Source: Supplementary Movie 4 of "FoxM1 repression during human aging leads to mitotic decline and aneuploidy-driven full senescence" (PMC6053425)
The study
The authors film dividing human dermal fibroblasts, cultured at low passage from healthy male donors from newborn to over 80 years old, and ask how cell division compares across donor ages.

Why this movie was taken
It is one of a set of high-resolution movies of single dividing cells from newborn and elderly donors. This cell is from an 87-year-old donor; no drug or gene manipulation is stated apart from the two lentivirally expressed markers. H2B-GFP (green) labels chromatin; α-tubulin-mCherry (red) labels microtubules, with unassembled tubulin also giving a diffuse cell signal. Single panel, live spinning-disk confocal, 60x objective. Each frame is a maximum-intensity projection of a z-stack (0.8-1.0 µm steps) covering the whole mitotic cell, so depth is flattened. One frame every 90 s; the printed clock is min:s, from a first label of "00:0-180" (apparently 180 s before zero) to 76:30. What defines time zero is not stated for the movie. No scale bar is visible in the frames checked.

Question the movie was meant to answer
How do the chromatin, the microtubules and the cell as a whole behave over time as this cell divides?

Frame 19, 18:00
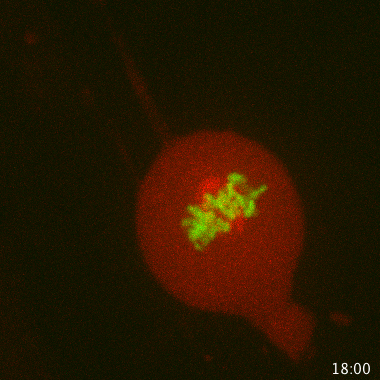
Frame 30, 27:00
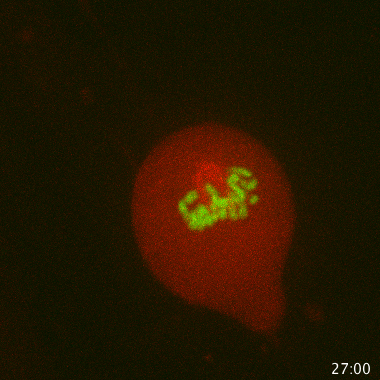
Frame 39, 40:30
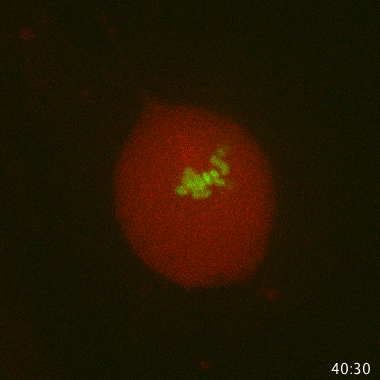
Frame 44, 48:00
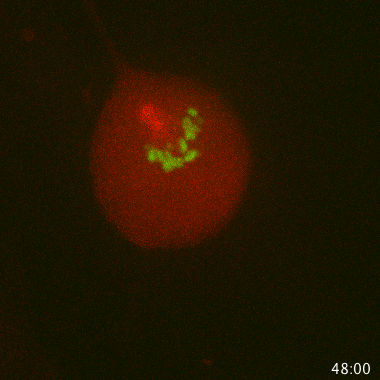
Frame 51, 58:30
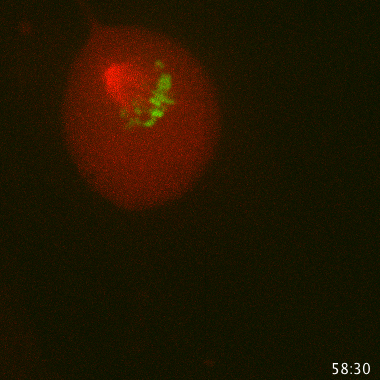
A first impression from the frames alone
The anaphase delay may come before the spindle tilt rather than result from it. Frames: at 18:00-22:30 two poles flank a ragged chromosome band, still roughly in plane, and no sisters separate. The second pole disappears only between 24:00 and 27:00. The study's example neonatal cell, cited in the notes, was already in anaphase at 21:00. Inference: if that timing is typical, this cell was already late before it visibly tilted. The reverse causal order then becomes worth testing: a slow or unsatisfied checkpoint leaves a rounded cell waiting, and the waiting spindle loses its planar orientation. A shared cause, such as weak attachments or weak cortical anchorage, also fits. The comparison cell is one example, and tilt in the projection may begin before the pole is lost.

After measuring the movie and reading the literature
Cannot tell whether delay preceded spindle tilt
In this one old-donor cell a spindle pole vanished from view only after a typical young cell would have divided, but much of the spindle later left the imaged depth, so the movie cannot show when it tilted or whether waiting caused the tilt.

The test that would decide this, the angle between both poles in three dimensions over time, cannot be run on a flattened movie. Nor is there a checkpoint marker, or a young cell held in metaphase.

What is seen, in one of one cell: two poles flank a ragged chromosome band through 22:30 with no sister separation, and the second pole fades between about 24:00 and 28:30. The first reader's bare sequence is therefore right. Frames 25-29 are repeats.

Whether the spindle was planar before then is not established. Its projected length never exceeds about 5.5 um from 4:30, against 6.4-7.6 um in one planar 87-year-old cell (scales estimated from Fig. 2). It may have been oblique already, or simply short. Against my early-tilt reading, the length holds steady until about 24:00 and only then falls, as late tilting would predict.

Later frames are unreliable because the spindle leaves the imaged depth. Chromosome signal falls to 4% of maximum at 55:30 and returns to 61% at 63:00. Movies 1, 2 and 5 never fall below 35%; the progeria cell of Movie 7 falls to 20%. The first pole also disappears at about 39:00-45:00 and returns. Chromatin loss beyond the planar controls is clear only from about 34:30, so depth loss at 24:00-28:30 is possible, not shown. Anaphase timing is approximate; 61:30 is missing.

None of four other movies shows a late planar spindle that then tilts. The neonatal cell is end-on early, then planar, and labelled anaphase at 21:00; two slower 87-year-old cells keep both poles in view, though neither waits 60 minutes.

Fig. 2e of the source paper colours each cell's duration by phenotype. Read by eye, 14 mispositioned octogenarian cells have a median near 39 min and 15 normal cells near 40.5 (p=0.73); two neonatal mispositioned cells took 21 and 24 min. This gives no sign that slow cells are the tilted ones. But my counts differ from Fig. 2f, the groups are small, and tilt onset is not dated. The authors told reviewers that a pole was often outside the stacks.

Opened HeLa papers link tilt with delay. Mad2 depletion leaves microwell tilt unchanged, and BAG3 loss is proposed to act in the opposite order.

The cell is late and, by 60:00, steeply oriented, as the paper reports. Order and cause remain untested. I favour parallel faults (about 45%); delay-induced tilt is about 15%.

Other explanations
A. Delay causes tilt, about 15%. For: two poles still visible at 21:00-22:30, and projected length drops only after 24:00. Against: 0 of 4 movies repeat it; Fig. 2e gives no longer duration for mispositioned cells; in HeLa microwells Mad2 depletion left tilt unchanged (PMC3688943), although that shortens rather than prolongs waiting. Being later than one young cell is the paper's age effect (84/87y centre line about 43 min).
B. Tilt causes delay, about 15%. For: HeLa in circular microwells tilt and align slowly; BAG3 loss gives z-rotations and delay. Against: the same Fig. 2e dots.
C. Pole loss at 24:00-28:30 is mainly the spindle leaving the stack, with little change of angle then, about 10%. For: both poles fade in turn; authors say a pole was often outside the z-stacks. Against: chromatin loss beyond the planar-control minimum (35%) comes only from about 34:30.
Undetermined or mixed, about 15%.

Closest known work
Nearest: PMC6053425 (opened), same cell and a population plot of duration by phenotype; does not order the events. PMC3688943 (opened, passages): HeLa in microwells; tilt goes with checkpoint-dependent slow alignment; Mad2 depletion leaves tilt unchanged; cites actin disruption that tilts spindles without altering time to anaphase. Different cells, and delay removed rather than added. PMC4619738 (opened, passages): BAG3-depleted HeLa with z-axis rotations, unaligned chromosomes and delay; authors propose rotation could delay congression, the opposite order. Not opened, search openings only: PMC5603589 (Palladin), PMC6240335 and PMC4460818 (Plk1 and orientation). Left as new: only the untested order (delay first) in aged fibroblasts.

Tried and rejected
Bleaching as main cause of chromatin loss: rejected, signal returns and cytoplasmic tubulin falls about 10%. Compaction and overlap alone: accounts for the fall to about 35%, not to 4%. Step refocus at anaphase: no clear step in one weak debris spot; two other spots gave no usable signal, so not excluded. Looser spindle-length measure was contaminated by cytoplasm and later clipped: not used. Automatic neonatal length is clipped by my mask: only the end-on to in-plane change is used.

